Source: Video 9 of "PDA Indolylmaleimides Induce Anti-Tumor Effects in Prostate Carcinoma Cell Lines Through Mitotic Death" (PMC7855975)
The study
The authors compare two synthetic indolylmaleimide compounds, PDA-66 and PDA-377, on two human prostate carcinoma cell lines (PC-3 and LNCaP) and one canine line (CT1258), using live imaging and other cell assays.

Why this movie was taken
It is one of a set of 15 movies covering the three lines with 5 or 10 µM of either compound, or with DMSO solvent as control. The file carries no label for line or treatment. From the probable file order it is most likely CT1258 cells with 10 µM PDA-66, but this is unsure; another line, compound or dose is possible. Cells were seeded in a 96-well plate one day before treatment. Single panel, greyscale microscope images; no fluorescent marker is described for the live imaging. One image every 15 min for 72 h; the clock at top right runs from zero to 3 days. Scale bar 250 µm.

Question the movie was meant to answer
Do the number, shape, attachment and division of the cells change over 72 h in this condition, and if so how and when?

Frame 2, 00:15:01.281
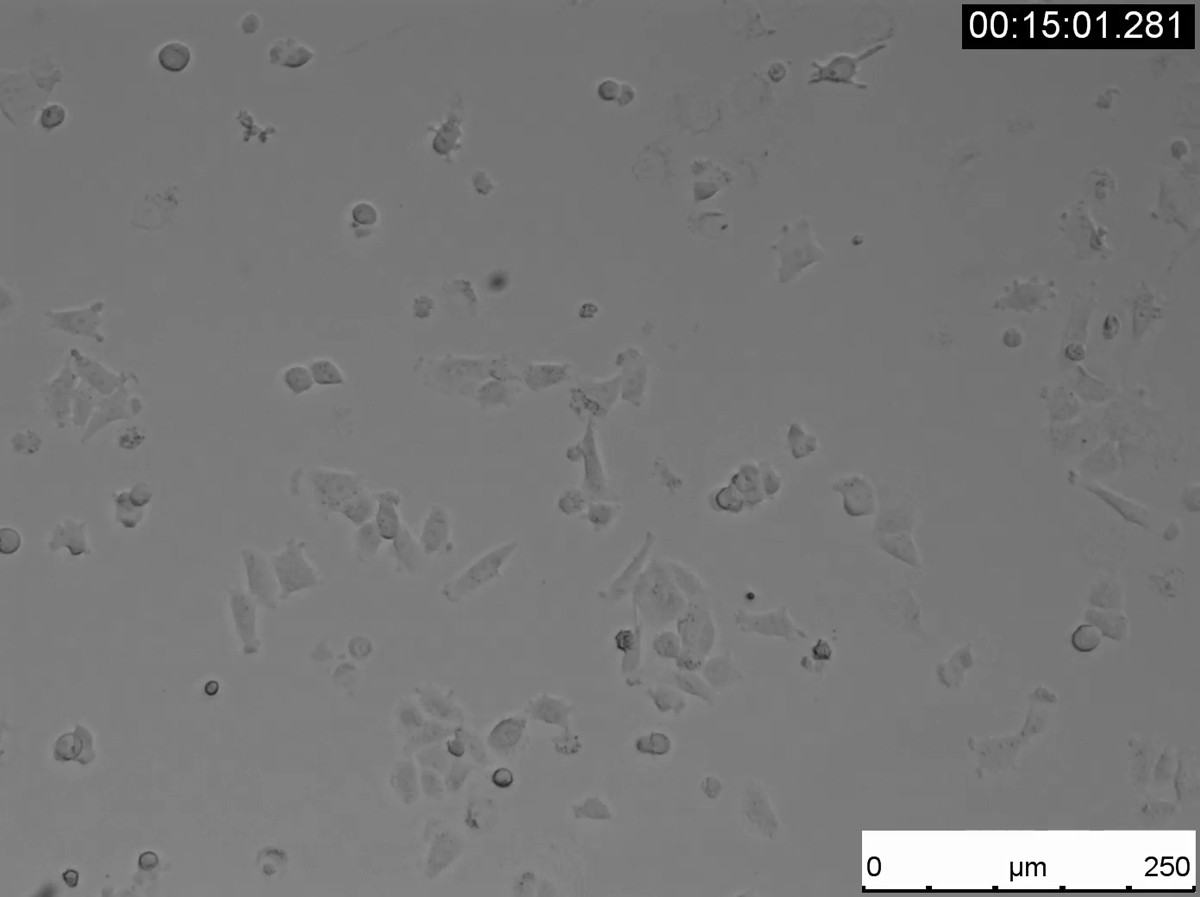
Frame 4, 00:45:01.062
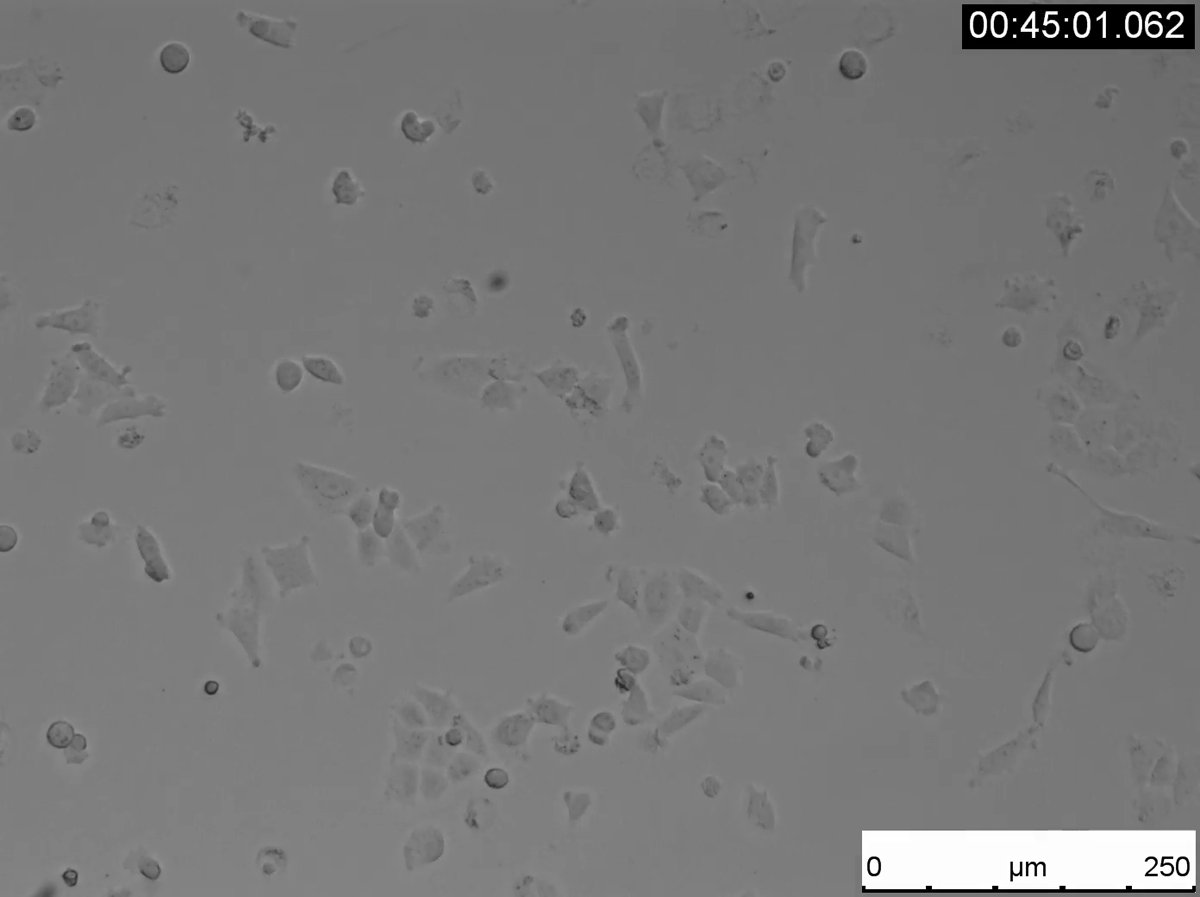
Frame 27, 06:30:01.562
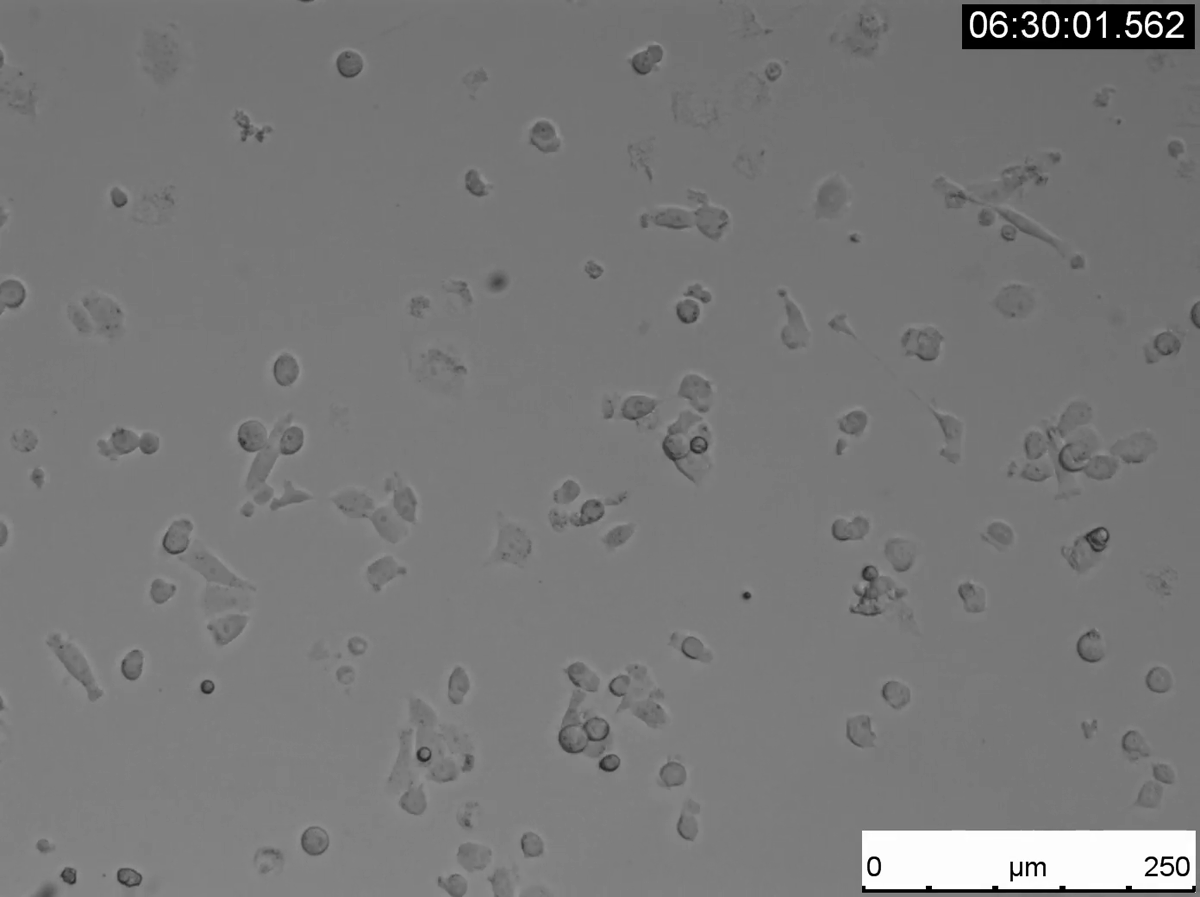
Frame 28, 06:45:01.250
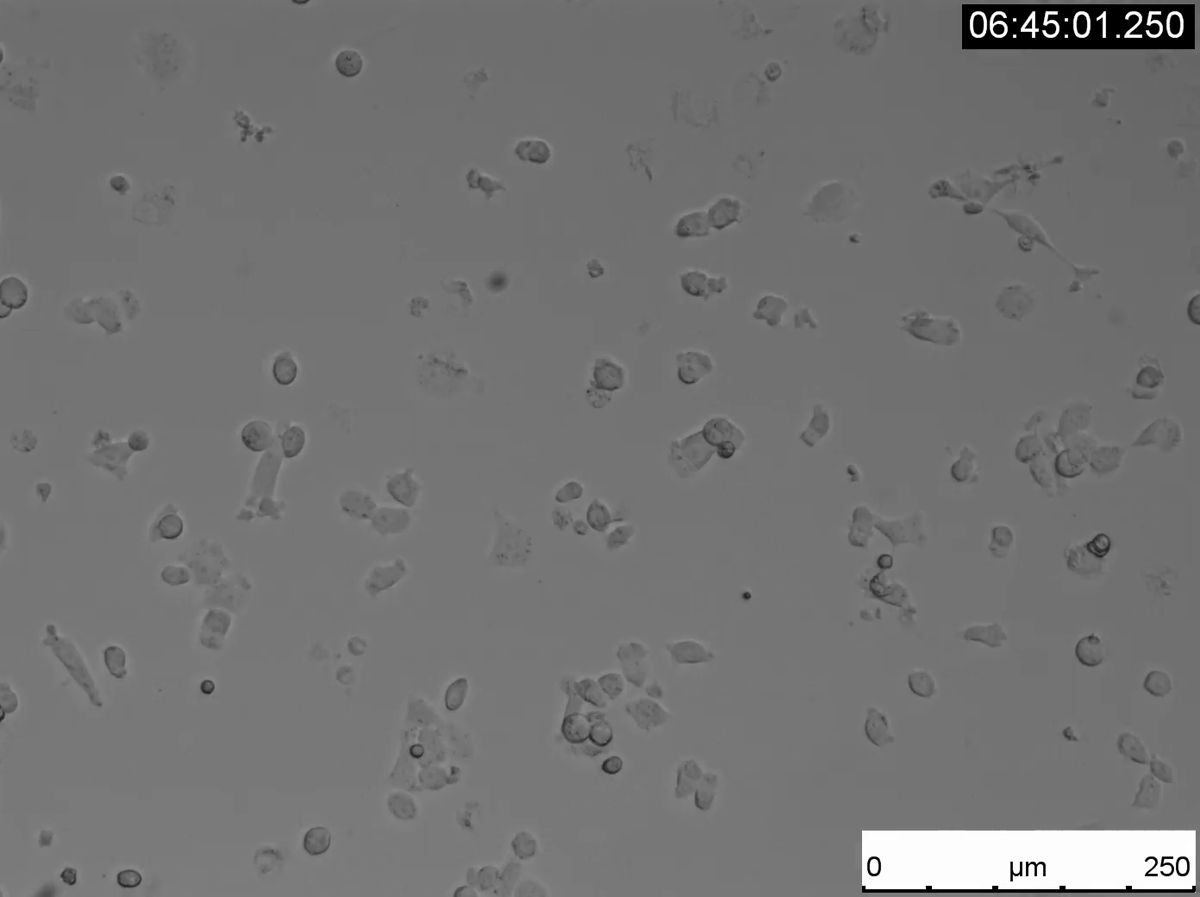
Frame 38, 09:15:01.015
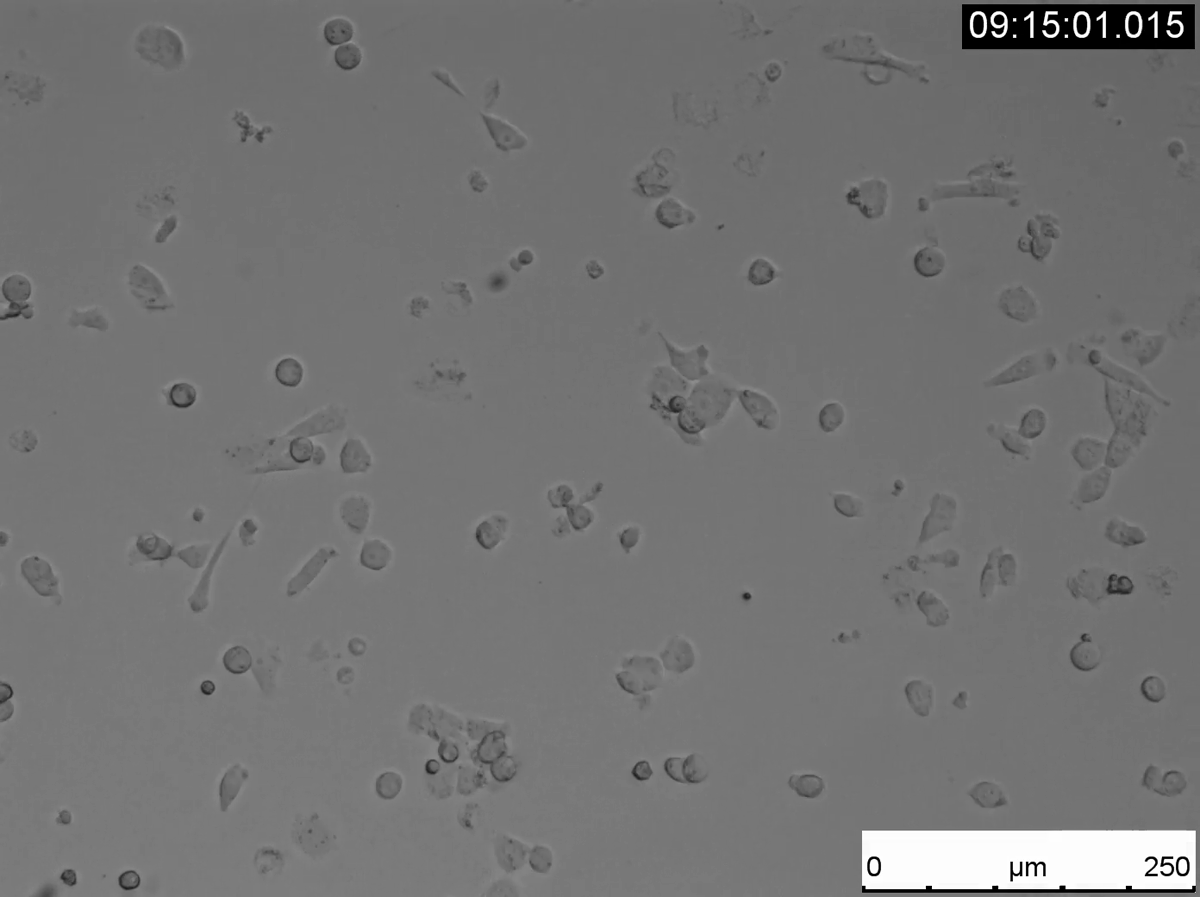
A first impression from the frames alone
The fate of long-rounded cells shifts with time: early ones flatten undivided, while many rounded from 13 h onward fragment. The frames show that spheres formed in the first 10 h stay round for about 3 to 6.5 h, contort and re-spread as one cell. The sphere that rounds at 13:00 stays round for about 14 h and then becomes beads. The sphere rounded at 20:00 dies by 27:00, and one rounded at about 36:30 dies by 46:15. The shift is not absolute, because two very large late cells (rounded at about 56:45 and 64:00) flatten again by 68:00. Established knowledge: cells held in mitosis race between cyclin B loss (slippage) and apoptotic signalling. Inference: longer exposure, DNA damage or extra chromosome sets before rounding may tip that race toward death, and the very large late cells may have become more resistant. Only a handful of cells could be followed, so this could be selection.

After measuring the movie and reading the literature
Rounded cells flatten or die, early and late
In this drug-treated culture, cells that round up without dividing either flatten again or break into fragments; both fates were seen before 10 h (3 of 9 died) and after 13 h (9 of 21 died), so a switch towards death at 13 h is not shown.

Cells blocked in mitosis by a microtubule drug can return to interphase undivided or die. The first reader proposed that the balance changes with time: cells rounding in the first 10 h flatten, while many rounding from 13 h fragment. The test this needs, blind tracking of every event with chromosomes visible, was not possible. I tracked spheres and scored 32 endings by eye.

Most named cells are real. Five early spheres flatten after 4-5 h. The cell rounding at 20:00 dies near 27:00 and one rounding at 36:00 fragments at 45:45. Both giant late cells flatten near 67:45, one after about 11 h. The cell of 13:00 enters a crowd, so its 14 h depends on identity.

The contrast fails. Three of nine cells rounded before 10 h die, two at the left edge and one at the top, though only one of these three is a clean case. From 13 h, 9 of 21 die and 12 flatten (p=0.70). The cleanest 19 events give 1 of 7 and 3 of 10 deaths (p=0.60). Video_8, probably the same line and drug at another dose, gives 0 of 3 and 3 of 11 (p=1.00). These numbers could still hide a moderate shift.

Dying cells tended to stay round longer: median 9.5 against 5.0 h (p=0.039). This weakens to p=0.21 in the cleanest events and p=0.51 in Video_8, and has exceptions both ways. It agrees with a race decided by time in arrest, as described for other antimitotics (PMC3006339; PMC5997697), but does not prove it. Mitotic status, slippage, apoptosis and molecular cause are all inferred.

One result speaks for the first reader. Pooling both movies with a 24 h cut, 9 of 16 late and 7 of 31 earlier entries die (p=0.028). The cut was chosen afterwards, the main movie alone gives p=0.28, and late fields are rich in easily tracked dead cells. In Video_8 some late flat cells contract directly to beads without a long sphere stage, so late death may partly bypass mitosis.

In the probable solvent control, rounded cells were seen dividing and none of 102 isolated tracks lasted 6 h (first 167 frames).

The source paper already reports mitotic death and slippage and shows one cell of each. What is left is a count of known fates and a weak, untested hint about late exposure.

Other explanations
1) A later, gradual drift to death. FOR: pooled over both movies, entries from 24 h 9 died:7 flattened against 7:24 before, p=0.028 (corrects an hour-offset error in the pooled line of). Video_8 has 2:0 after 24 h. AGAINST: cut chosen after seeing the data; main alone 7:7 against 5:13, p=0.28; cleanest main 2:5 against 2:10, p=0.60; cleanest main plus Video_8 p=0.16; dark dead cells are easier for the tracker to follow late. About 0.3; compatible with the main reading.
2) Selection or identity error made the first reader's contrast. FOR: early deaths at left edge and top are missing from its description of early cells; the 13:00 cell enters a crowd; it correctly listed the two giants as exceptions. About 0.6 as the source of the 13 h claim.
3) Some spheres are detached or stressed interphase cells. FOR: no chromatin marker; in Video_8 flat cells at about 41-48 h contract straight into dark beads. AGAINST: drug action, divisions in the probable control, smooth spheres. About 0.1 for most, higher for late ones.
4) Re-rounding polyploid cells behave differently. FOR: late spheres are larger (about 19-26 px radius against 13-15). AGAINST: large ones show both ends (f228-271 and f255-272 flatten; f145-184 and f226-239 die). No lineage traced. About 0.15.

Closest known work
Nearest, opened: PMC7855975 (source): same cells and drug, same two fates, no single-cell timing. 
PMC3006339 (passages read): stochastic competition of independent slippage and death, phase-contrast timing from mitotic entry; human lines, kinesin-5 inhibitor; does not address time since drug addition in the passages read.
PMC5997697 (passages read): RKO cells, both rates rise with arrest length over 72 h; synchronised human cells, arrest length rather than entry time.
PMC5386718 (passages read): indole tubulin inhibitors, mitotic death, undivided re-adhesion and later death in HeLa.
Not opened (search openings only): PMC5085236, PMC4868679.
Left as new: only per-cell counts and round times in this canine culture, and a weak post hoc hint after 24 h. The specific shift with entry time was not seen in the openings returned by checks, a limited search.

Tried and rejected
Raw track lengths as fate durations: rejected, the loose detector gave thousands of tracks and follows debris, interphase cells and swapped neighbours. Full-resolution detector too slow, replaced by half resolution. All 184 long tracks as events: rejected after montages; only events with a readable end were scored. Left out: right-edge cell f1-24 (possible early death, ambiguous), island sphere f144-183 (identity), left sphere of the f248-270 group (end unclear). The pooled line of a check shifted entries by one hour; recomputed in checks. Video_7 detection stopped at frame 167.

